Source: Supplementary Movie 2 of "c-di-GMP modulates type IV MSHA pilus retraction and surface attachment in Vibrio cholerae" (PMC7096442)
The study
The authors examine the MSHA pilus, a type IV pilus that the bacterium Vibrio cholerae needs to attach to surfaces. They label pili fluorescently in living cells and study how they behave and what the second messenger c-di-GMP and the pilus ATPases do.

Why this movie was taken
It is part of the basic description of labelled pili, in the time-lapse used for Fig. 2a. The cells are V. cholerae O1 El Tor A1552 carrying mshA T70C, a cysteine substitution in the major pilin that lets a thiol-reactive maleimide dye (Alexa Fluor 594) bind. Labelled MshA is shown in green, a false colour; the grey/dark background image is bright-field and shows the cell bodies. Cells were washed after labelling and placed on an agarose pad under a coverslip. The fluorescence was band-pass filtered, gamma-corrected and intensity-normalised, so brightness is not a direct measure of amount. Single panel, one frame every 6 s for 10 min (played at 5 frames per second). No clock or scale bar is visible in the frames seen.

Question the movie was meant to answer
Do the labelled pili on the cell surface change over time, and if so how, when and where?

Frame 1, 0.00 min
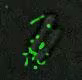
The system is a pair of touching *Vibrio cholerae* rods and their MshA pili, the type IV fibres the cells use to hold on to surfaces. From work on this and related systems, an envelope-spanning machine builds each pilus from MshA pilins stored in the inner membrane. The ATPase MshE, which binds c-di-GMP, drives extension, and PilT can power retraction by returning subunits to the membrane. The maleimide dye marks the T70C pilin, in fibres and in the membrane pool (PMC9815625). Because free dye was washed away, any pilus that grows later must be built from pilin already labelled, probably including recycled subunits, or stay dim. The movie therefore tests whether surface pili are fixed or keep extending and retracting, and where.

At the start the pair is already piliated at several sites. One long, fairly straight pilus lies beside one end, a short curved one hugs the opposite pole, and several overlapping fibres crowd the flank near that pole. Compact spots on or beside the bodies could be short pili, fibres seen end-on or bundles. Some fibres show no clear link to the envelope, so they may be shed or attached out of focus. The bodies look dark, but band-pass filtering would suppress a diffuse membrane pool. One frame cannot tell growing, shrinking and static pili apart.

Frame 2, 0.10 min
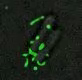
The pili hold still over these 6 s: I see no clear extension, retraction or new fibre. The cell, its pili and the isolated spot away from it all shift together by the same small amount, which is drift of the sample rather than pilus motion. The long pilus beside one end keeps its length, the curved one still follows the opposite pole, and the flank cluster keeps its arrangement.

In other type IV pilus systems, retraction often runs at tenths of a micrometre per second or faster, so a pilus retracting at that pace should have shortened visibly here. The machines under these pili are therefore probably paused, or working too slowly to detect in one interval. The fibres with no clear link to the cell also stay in place and keep their shape, so they are not diffusing freely; they are probably held against the agarose or coverslip, or anchored to the cell. That does not settle whether they are shed.

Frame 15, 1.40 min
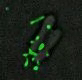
The curved pilus at the pole is the first to move clearly: it holds its shape for about a minute, its far arm fades at 1.2 min, and by 1.4 min only a short stub remains beside the envelope. As the arm disappears, the spot just beyond the pole brightens and enlarges. That favours a fibre whose base stays anchored while its free arm swings across to the spot, probably under thermal motion.

Retraction, with PilT returning pilins to the inner membrane, is the main alternative, and breakage with a piece settling on the spot is another; this interval alone cannot exclude either. Neighbouring pili persist, so bleaching or global defocus is unlikely.

The inner lobe of the flank cluster and a small fibre between the cluster and this pole also dim a little, by roughly a sixth, which could be early loss of labelled fibre but is too small to call. The long pilus straightens slightly without clear shortening, and most other pili stay static, so any activity is local to individual machines.

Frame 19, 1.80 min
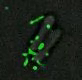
The curved polar pilus was not lost. By 1.5 min its far arm is back at full length with the old curve, it stays through 1.6 min, and by 1.7 min only the part nearest the envelope is clear again, trailing a faint end that persists at 1.8 min. The return argues against one-way retraction or breakage, and the spot beyond the pole is still there beside it.

Retraction and regrowth within 6 s is possible at rates known for other type IV pili. But the return to the same curve and the faint trailing end fit better with a fibre anchored at its base, its free arm flexing out of focus or moving during exposure, probably by thermal motion. I cannot exclude length change driven by MshE and PilT.

The flank gives a different kind of change. Between 1.6 and 1.7 min the inner lobe of the cluster narrows to a point and the small fibre between cluster and pole dims, both now about a quarter to a third below their starting signal, while the rest of the cluster keeps its shape. That could be partial retraction or tilt out of focus; no swing is visible here. The long pilus keeps its length.

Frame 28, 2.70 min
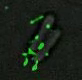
The pilus at the pole is still attached at its base, and its free arm now swings between headings at full length. From 2.0 to 2.2 min only a short segment beside the envelope is clear, but at 2.3 min the whole bent arm is sharp again on its old side. Within 6 s, at 2.4 min, the fibre points instead to the spot just beyond the pole and meets it; by 2.6 min it is a stub again on its old heading, and at 2.7 min it bridges to the spot once more.

A full arm on one side followed at once by a bridge on the other strengthens the case for a flexible fibre pivoting about its envelope anchor, probably under thermal agitation. Rapid extension and retraction by MshE and PilT could add to it. The spot stays put when the bridge disappears and the cells do not move, so there is no sign of a pulling load.

The flank is losing labelled fibre. The small fibre beside the pole falls to roughly two fifths of its starting signal by 2.4 to 2.5 min, the cluster's inner lobe is now a thin point, and the faint flank spot dims. The isolated spot away from the cells dims much less, so bleaching alone does not explain it. Retraction is likely but tilt is not excluded. The long pilus keeps its ends.

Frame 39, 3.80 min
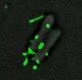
The pilus at the pole keeps switching between several positions rather than shortening progressively. It bridges to the spot beyond the pole through 2.9 min, is a short stub angled the other way at 3.0 and 3.1, and bridges again at 3.2. At 3.3 it shows a bent arm with a bright tip between the spot and its old heading, then it alternates almost every frame: stub at 3.4, bridge at 3.5, stub at 3.6, bridge at 3.7, stub at 3.8. Each time the bridge forms the spot becomes brighter and elongated, and when it goes the spot is round again, so the fibre's outer part probably lies across or beside it. Such fast switching with repeated return to one reach favours a pivoting fibre. Cycles driven by MshE and PilT would have to reach the same length every few seconds, which is less likely but not excluded.

The long pilus also moves slightly: between 3.3 and 3.5 min its far end turns outward by about 5° and stays there, while the end beside the cell holds still. That hints at attachment there. On the flank, the cluster's inner lobe and the faint spot keep dimming slowly, while the larger fibres are unchanged.

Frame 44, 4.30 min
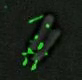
The pilus at the pole now shows that it still has a long outer arm, so its time as a stub was probably not retraction. At 3.9 min a faint blur appears beyond the stub, on the side away from the spot. By 4.0 min it has resolved into an arm bent sharply away from the base segment. The fibre swings back to the spot by 4.1 min, curves along its edge at 4.2 min, and at 4.3 min runs nearly straight across it with its tip just beyond.

The blur before the sharp arm fits a fibre moving or out of focus, and its reach is similar in both directions. A flexible fibre pivoting about its anchor explains this more simply than cycles driven by MshE and PilT, though small length changes could be hidden. The spot may be only a transient resting place.

The small fibre between the flank cluster and this pole is by now barely detectable and the faint flank spot is under half its starting signal, a slow loss that could be retraction. The long pilus and the larger flank fibres stay essentially unchanged, as expected if they are held against the cell or substrate.

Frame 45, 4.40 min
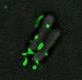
The long pilus, almost still for more than four minutes, has swung toward the cell flank within 6 s. Its end next to the cell pole stays where it was, while the rest sweeps through roughly 30° and now curves alongside the body. This pivot strongly supports attachment to the cell at that end, so the fibre is unlikely to be shed. Its far end was probably stuck to the agarose or coverslip and has just let go, which corrects my view that the whole fibre was held in place.

The free part looks dimmer, blurred and somewhat shorter, as expected if it is moving during exposure or tilting out of focus. Partial retraction, perhaps by PilT, could also have pulled the tip loose, so a real loss of length remains possible; a return to full length would argue for tilt.

The pilus at the opposite pole has left the spot again and shows only its base segment, repeating its earlier behaviour. The flank cluster is unchanged.

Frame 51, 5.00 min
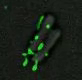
The long pilus, now free at its outer end, keeps swinging about its base and behaves like the pilus at the opposite pole. Its arm blurs and dims along the cell flank until, at 4.8 min, only the segment nearest the pole is clear. By 4.9 min it is a sharp, straight fibre angled outward, and at 5.0 min it lies closer to the flank, at least as long as at 4.4 min. The base stays put throughout.

Such recovery argues against lasting retraction when the tip came loose. A tethered fibre tilting out of focus and back under thermal motion is the simplest explanation, although fast retraction and regrowth by PilT and MshE between frames remains possible. Losing its outer contact therefore seems to have released the pilus to move, without clear evidence of the motor acting.

The other polar pilus returns to the spot at 4.6 to 4.7 min, mostly leaves it at 4.8 min and rejoins it by 5.0 min. Most flank fibres hold their positions.

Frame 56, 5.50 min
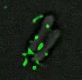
The long pilus keeps swinging about its fixed base at the cell pole and regains its full reach when it turns outward, so this is pivoting rather than net retraction. Its arm lies along the flank at 5.0 min, is bent with a blurred outer half at 5.1, and is sharp, straight and longest at 5.2 after turning outward by nearly 50° from its 5.0 min position. It is back along the flank at 5.3, dim at 5.4 and curved outward at 5.5. Beside the flank, at 5.0 and 5.3 min, its visible reach is about 10 to 20% shorter than at 5.2. Tilt, with a dimmer outer end, explains this better than PilT and MshE repeatedly removing and restoring the same short length. The shorter reach at 5.5 min is probably bending or tilt.

The pilus at the opposite pole bridges to its spot at 5.2 and 5.3 min, then becomes a stub angled away, with a faint trailing arm, at 5.4 and 5.5. The two pili show no fixed coupling, which favours independent thermal motion over a shared flow. Such sweeping could help a tip find a surface, though no capture is seen here. The flank cluster is unchanged.

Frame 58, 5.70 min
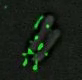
The long pilus is still pivoting about its base at the cell pole, and its full length returns at once. Its short, curved form at 5.5 min gives way to a straight, longer fibre pointing outward at 5.6 min. By 5.7 min it has swung roughly 30° back toward the flank at nearly the same length. This supports bending or tilt, rather than PilT-driven shortening, as the reason for the reduced reach at 5.5 min, though a brief retraction and MshE-driven regrowth is not strictly excluded. The outer end looks thicker than the base, probably because the free tip moves or tilts most during exposure.

At the opposite pole, the pilus leaves its stub position and bridges to the spot in both later frames. The faint trailing arm on the other side disappears as the spot brightens and lengthens, as expected if one arm of fixed length has moved across. The flank fibres hold still, so the mobility remains specific to pili with free outer parts.

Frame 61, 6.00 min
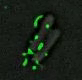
The long pilus has bowed outward and, unlike in its recent swings, now keeps its shape. Straight at 5.7 min, it is curved by 5.8, leaving the cell pole more sideways and bending back along the flank, and stays nearly the same through 6.0 min. The bow brings the tip only slightly closer to the base, and the length along the curve is about the same as the straight fibre, so neither PilT shortening nor MshE growth against a pinned tip is needed. The pause probably means the outer part has touched the agarose or coverslip again, though 12 s is too short to call it re-attachment; a chance lull is possible.

The pilus at the opposite pole keeps moving. It leaves the spot at 5.8 min with a faint arm sweeping away, points back toward the spot at 5.9, and is angled away again at 6.0. That faint arm again argues that the stub is not a retracted pilus. The flank fibres remain still.

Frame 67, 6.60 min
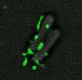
The long pilus now alternates between pauses and sudden swings, as a springy fibre would if its outer part repeatedly touched the agarose or coverslip and let go. Its bow is gone by 6.1 min, when it is straight and turned well away from the flank, so any re-attachment at 6.0 min was brief. It then shifts only slightly until 6.5 min, and by 6.6 min has swung about 30° back toward the flank. The base stays at the cell pole and the length is nearly constant, with only a small shortfall at 6.6 min that slight bending or tilt would explain. Nothing here requires PilT or MshE to act, and chance lulls could also produce the pauses.

At the opposite pole the pilus is mostly a stub through 6.4 min, bridges to the spot at 6.5, and at 6.6 shows a bent outer arm on the other side. The arm's return again rules against lasting retraction. The flank cluster is unchanged.

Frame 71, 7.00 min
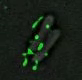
The long pilus goes on pivoting about its base at the cell pole, again with short rests and one abrupt move. It settles against the flank at 6.7 and 6.8 min, slightly bowed, then swings outward by about 35° within 6 s and holds that angle at 6.9 and 7.0 min. Its length stays the same to within a few per cent on both sides of the swing, so neither PilT nor MshE needs to have added or removed pilin. Rests this short fit brief contacts with the cell, agarose or coverslip, but could still be chance.

At the opposite pole the pilus is a stub at 6.7 min, bridges to the spot at 6.8, and at 6.9 shows nearly the same bent outer arm as at 6.6. By 7.0 min the arm has gone and the stub points toward the spot. The recurring bend suggests a preferred curvature or a contact it revisits, rather than regrowth. The flank fibres keep their arrangement, but one compact spot on the flank has begun to shift slightly inward, over the cell body.

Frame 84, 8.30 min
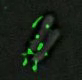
The long pilus has become much quieter, so its outer part is probably in contact with the agarose or coverslip again, this time for longer. It lies at nearly the same angle, within about 10°, for over a minute, with its base at the cell pole and almost constant reach. Even when it bows outward at 8.1 and 8.2 min, the two ends stay nearly in place, and it is almost straight again by 8.3. A fibre held at both ends with a little slack would do this. Slight growth or subunit return by MshE and PilT could change the slack, but is not needed.

The opposite pole's pilus remains mobile: mostly a stub until 7.5 min, with faint arms on the side away from the spot at 7.1 and 7.5, it bridges to its spot at 7.6, largely leaves by 7.9, and then switches between bridging at 8.1 and 8.3 and a stub with a faint side arm at 8.2.

One compact flank spot shifts inward over the cell body by 7.2 min, by roughly a tenth of the long pilus's length, and stays there, so at least one short flank pilus has repositioned or tilted. Other flank fibres keep their places. A faint one thins, but the isolated spot away from the cells dims too, so bleaching or focus is likelier than retraction.

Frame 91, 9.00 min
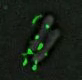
The long pilus has come loose again. It rests at one angle until 8.5 min, then dims and tilts toward the flank at 8.6 and is dim along its whole length at 8.7. By 8.8 only the segment nearest the cell pole is clear, trailing a faint end along the body. At 8.9 it is straight, sharp and back to about its earlier length, angled outward, and at 9.0 it bows, with a faint tail beyond its bright part. Other pili stay sharp at 8.8, so global defocus is unlikely. The faint tails suggest the missing arm was moving or out of focus; retraction by PilT and regrowth by MshE within 6 s remains possible but is not needed. The quiet spell therefore probably reflected a reversible contact, not lasting attachment.

At the opposite pole, the pilus leaves its spot by 8.5 min. A faint outer arm shows on the other side at 8.5 and 8.9, and the pilus points to the spot again at 9.0, again favouring a swinging arm over retraction. The compact flank spot that had shifted inward moves part of the way back at 8.6 to 8.8 min, so that short pilus was displaced, not lost. The other flank fibres keep their arrangement.

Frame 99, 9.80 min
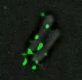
The long pilus swings freely again and then shortens to a stub while still in focus, making this the best case so far for PilT-driven retraction. It straightens and turns outward by roughly 35° at 9.1 min, holds there at full length through 9.3, and at 9.4 and 9.5 lies dim and blurred along the flank. At 9.6 it is sharp, bright and straight again, angled outward, but about a fifth shorter than at 9.1 to 9.3. Only 6 s later, at 9.7, a faint tailed stub remains, and at 9.8 a weak spot just off the pole.

The short, sharp fibre at 9.6 is hard to explain by blur, though some tilt could shorten it. If the pilus was about 1 µm long, near the top of the usual 0.4 to 1.2 µm for MSHA pili (PMC8282333), losing most of it in 6 s is a plausible speed for a type IV pilus motor. A similar loss at 8.8 min reversed within 6 s, so tilt remains open for the final stub; no recovery is seen yet.

At the opposite pole, the pilus alternates between bridging to its spot, at 9.4 and 9.7, and a stub with a faint arm on the other side, at 9.5 and 9.8. The larger flank fibres stay still and sharp, excluding global defocus.

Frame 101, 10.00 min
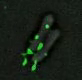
The long pilus has now gone from its place, and retraction, probably powered by PilT, is the best explanation. At 9.9 min only a faint thin streak remains beside the cell pole, and by 10.0 nothing is left there. In every earlier dimming the segment nearest the envelope stayed visible; this time a fibre that was sharp at 9.6 min vanished toward its base within 24 s, most of it in the first 6 s. Retracted labelled pilins would spread through the inner membrane, where filtering would hide them.

Other readings remain. The movie ends before any recovery could be seen, so detachment or a fibre standing wholly out of focus is possible. A faint thin line also strengthens over the cell end, between its tip and the polar spot, as the pilus disappears; it could be the same fibre swung across the pole, another pilus or a filtering artefact. The trigger is unknown too: repeated exposure can itself cause MSHA retraction, although A1552 is much less sensitive than another strain (PMC9815625).

At the opposite pole, the stub with its faint side arm at 9.9 min swings back to bridge the spot at 10.0, still a tethered, moving fibre. The larger flank pili remain unchanged. Pili on this pair of cells therefore behave independently: most are static, some pivot, and one probably retracts.

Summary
MSHA pili are fibres of MshA pilin, built at envelope machines from an inner-membrane pool. From other work, MshE drives extension and PilT can power retraction. The dye marks existing pilin, so the movie follows labelled fibres on what appear to be two touching *V. cholerae* rods.

The larger flank fibres kept their positions for 10 min, but parts of the flank cluster did not: from about 1.7 min its inner lobe narrowed, and a small fibre beside the pole faded and was nearly undetectable by 4.2 min. The pilus at that pole lost and regained its outer arm from 1.4 min on, repeatedly bridging to a nearby spot (2.7, 5.0, 10.0 min). A full or faint arm on its other side (2.3, 4.0, 5.5 min) indicates a flexible, tethered fibre pivoting rather than retracting. The long pilus at the far pole stayed nearly still until its outer end swung free at 4.4 min. It then pivoted about its base, with pauses, largely conserving length. At 9.6 min it was sharp but about a fifth shorter, at 9.7 a stub, and by 10.0 gone, probably by retraction. I saw no clear assembly of a new pilus.

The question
Yes, some surface pili change, but the movie answers only partly how. Movement is clear: the polar pilus changes direction between 2.7, 4.0 and 5.0 min, and the long one swings from 4.4 min. Loss is also clear, comparing 7.0 with 10.0 min. Retraction is the best reading for the long pilus, because a sharp, shortened fibre came just before the stub and the base vanished last; tilt, a swing across the pole or detachment are less likely but open. The early flank losses exceed the dimming of an isolated spot away from the cells and resemble the gradual loss of pili in the companion movie of another cell, so they may be retractions too. Changes occur at individual pili near both ends of the pair, not everywhere at once. Extension is not shown here: every regained length could be a return to focus, whereas a companion movie shows a labelled fibre appearing and lengthening over a few frames. The movie cannot identify the motor.

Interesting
First, the long pilus disappeared only after its tip came free at 4.4 min, though more than five minutes later. Surface contact might hold a pilus out and its loss permit retraction, but repeated exposure can also trigger MSHA retraction, less so in A1552 (PMC9815625). Confidence is low, from one event. Many release events, in wild type and ΔpilT, at different exposure rates and with faster, three-dimensional imaging, would test this. ΔpilT also makes fewer pili (PMC9815625), so PilT would best be depleted after pili have formed.

Second, pili behaved differently at the same time: most were static, two pivoted, a few flank fibres faded and one vanished. Machines may be controlled locally, or some fibres may simply be stuck or shed. The difference is certain, its cause is not. With two rods present, control within one cell is unproven. A membrane marker, tagged PilT and MshE and gentle flow could separate these options.

Third, the polar pilus repeatedly returned to the same spot, sometimes in alternate frames. The spot could be a weak adhesion site or a shed pilus it sticks to, or the fibre may have a preferred curvature. The return is certain; sticking is a guess, though MSHA pili can adhere along their whole length (PMC8282333). Dwell times and angles on passivated and adhesive surfaces would distinguish them.

